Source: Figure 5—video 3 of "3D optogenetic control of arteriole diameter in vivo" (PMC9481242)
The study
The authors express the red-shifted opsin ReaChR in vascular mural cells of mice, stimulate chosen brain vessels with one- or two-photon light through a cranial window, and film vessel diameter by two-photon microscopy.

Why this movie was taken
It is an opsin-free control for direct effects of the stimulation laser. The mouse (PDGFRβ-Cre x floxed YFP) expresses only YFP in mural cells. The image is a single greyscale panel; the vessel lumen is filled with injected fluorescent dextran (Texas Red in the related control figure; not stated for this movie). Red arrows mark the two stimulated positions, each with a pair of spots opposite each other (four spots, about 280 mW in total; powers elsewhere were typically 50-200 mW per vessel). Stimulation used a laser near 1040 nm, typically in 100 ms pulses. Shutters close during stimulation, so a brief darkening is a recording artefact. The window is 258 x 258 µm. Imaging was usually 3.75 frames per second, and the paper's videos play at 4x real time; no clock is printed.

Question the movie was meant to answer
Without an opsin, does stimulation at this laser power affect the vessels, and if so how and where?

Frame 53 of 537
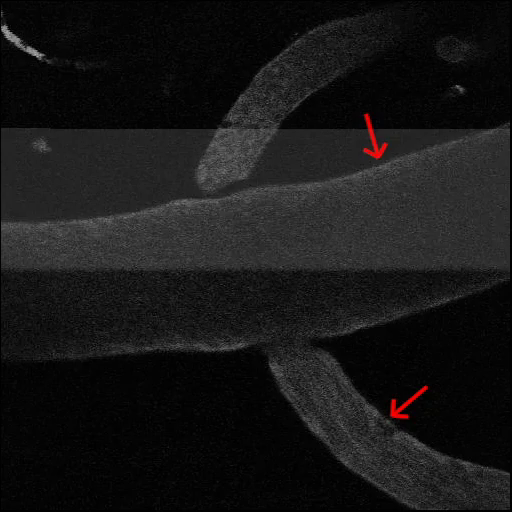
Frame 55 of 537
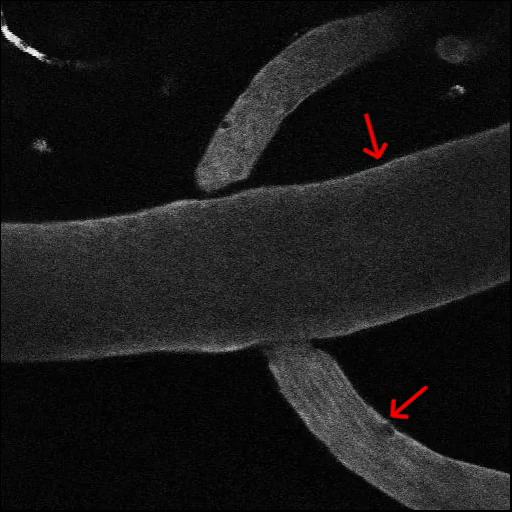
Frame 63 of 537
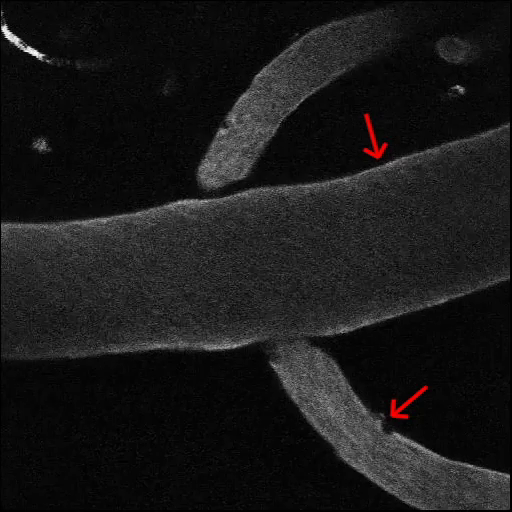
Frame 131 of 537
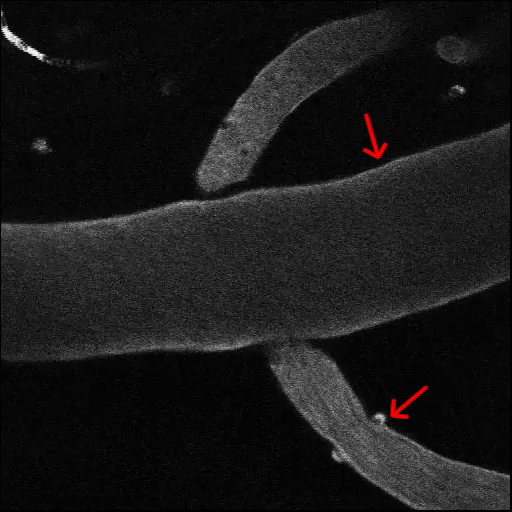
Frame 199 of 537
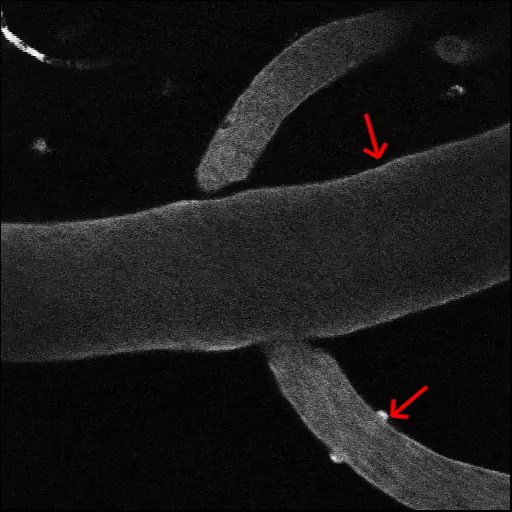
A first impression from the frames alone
The first lesion may prime the wall: a site with no clear void after pulse 1 forms one after pulse 2. Seen: after pulse 1 only the arrow side shows an immediate dextran-free patch. The opposite wall looks smooth at frames 53-62, and its bud appears later (visible by frames 77-92). After pulse 2 both sites open rounded voids within one image, and the arrow-side void is more than twice the width of the first spot. Inference: the bright material left by pulse 1 (injured cells, trapped dextran, autofluorescent product or residual gas nuclei) absorbs light or seeds gas, lowering the damage threshold at exactly those points. If so, the safe power for a single pulse would not be safe for repeated pulses at one site. Unequal pulse power or a small shift of the wall relative to the spots could also explain it.

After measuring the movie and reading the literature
Second laser pulse injures an already injured vessel more
In both of two movies with a repeated strong laser pulse, a brain vessel that the first pulse had marked without visible leakage formed dark bubble-like holes and leaked dye after the second, but the movies cannot show whether the first injury caused the worse response.

First, what cannot be tested: no fresh wall was first hit at the time of pulse 2, and neither power nor spot position is logged per pulse. Priming by the first lesion is therefore a hypothesis.

What is seen: the mouse carries no opsin, so the response is a direct laser effect. At pulse 1 the arrow-side wall of the small vessel loses dextran signal at once; the facing wall shows nothing above noise in the pulse image or the next (0.82 and 0.83; pre-pulse lowest 0.73). Both sites then grow bright buds over tens of seconds while the vessel constricts and recovers. Dye outside the facing wall does not rise. About 47 s later pulse 2 opens a dark round void at 2 of 2 sites, and signal outside the facing wall climbs from about 6 to 127 grey levels.

The size claim needs narrowing. The void is 8.8 against 4.1 um at one threshold and 9.3 against 6.5 um at another, but one image later the first patch is the larger (7.3 against 6.0 um), and the red arrow hides part of it. Darker, closed, rounded and at both sites is the safer statement.

The order repeats in Fig 5 video 1, a different mouse: a notch near 5 um, measurable in one image only, then a void near 20 um and leakage. The paper's legend describes that order. So 2 of 2 vessels marked by pulse 1 responded more at pulse 2. The large vessel had the same two pulses and did not visibly react, though the test there is weak and one value was marginal. Repetition alone is thus not sufficient.

Lateral wall movement is excluded to 0.07 um; a small focus change is not, as one static feature changed. The stimulation band matches between pulses but also matches the 200 mW movie, so it is blind to power. At 200 mW the site shows no void by eye, with one marginal dip. Two ordered pairs would both rise by chance about one time in four, and both movies were chosen as damage examples. Void centres lie 4-5 um lumenward of the buds, which does not favour bright residue as the absorber. That the voids are gas is inferred from shape and shrinkage; bubbles in protein-rich medium last seconds.

The nearest known result is cumulative infrared damage in brain ending in carbon particles and long-lived bubbles. What is left is a new case on two arterioles, with the causal claim untested and the order already half stated in the source.

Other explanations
1) Pulse-to-pulse power difference or chance near a steep threshold: about 30%. For: damage at about 280 mW but no void by eye at about 200 mW at the same site. Against: one power per legend; same order in 2 of 2 movies. Pixels cannot decide: the shutter band was equal (27.3 vs 27.2) but was also 27.6 at 200 mW, so it does not report power. 2) Axial or spot registration shift: about 15%. Lateral wall shift is excluded. Two static features correlate at 0.99 across the gap, but one fell to 0.85 (0.995 within the pre-pulse period), one spot dimmed to 0.79 of its signal, a faint one was uninformative (0.35; 0.23 within the pre-pulse period), and the upper branch shifted 0.9 px, so a small focus change is not excluded. 3) Mechanically weakened wall without a lowered optical threshold: part of cumulative injury, not separable; explains leakage, less readily a larger void. 4) Recording artefact: under 5%; voids persist and shrink over several images after the shutter image.

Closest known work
Nearest: PMC4208781 (opened by keyword): repeated near-infrared scanning of brain, in vivo and ex vivo, gives cumulative damage, stable fluorescent product, carbon particles and late long-lived bubbles. Same: damage adds up at one site and ends in bubbles. Differs: many imaging scans of label-free tissue, not two 100 ms pulses on an arteriole wall. The source paper PMC9481242 (opened) describes the same damage-then-rupture order for Fig 5 video 1. Left as new: voids at both facing sites of a second vessel, including one with no immediate void before, and the untested idea of a lowered threshold. PMC3197572 (opened): arterioles irradiated again at about 50% more energy until they bled; a second irradiation of an already bleeding arteriole enlarged the red-cell core by 37%, read as clotting limiting the bleed. PMC9643501 (opened): protein-stabilised gas bubbles last seconds, and successive pulses are not simply additive. PMC4263672 (opened): later pulses meet persistent gas bubbles, at microsecond gaps. PMC10302843 (opened): retinal threshold lowered by repetition for 16-20 us pulses, not for 8-12 us.

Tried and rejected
Shutter-band brightness as a power meter: rejected, equal at 200 and 280 mW at this site. In video 1 the band fell from 67.7 to 62.6 at pulse 2, again not usable as a meter. First void-area script with a fixed baseline mask: rejected after frame 55, because wall movement counts outside space as void. Second script merged the first patch with outside space at frames 53-57 (flagged 'touch'): not used there. Video 1 notch segmentation found 0 px at frames 45 and 47 although a notch is visible by eye, so its first size rests on frame 43 alone. Diameters after leakage (e.g. 54 um) are contaminated by dye. Flash detection by mean difference missed video 1's pulses, later found at frames 42-43 and 392-393. Not run: focus matching by image stack (no stack exists).

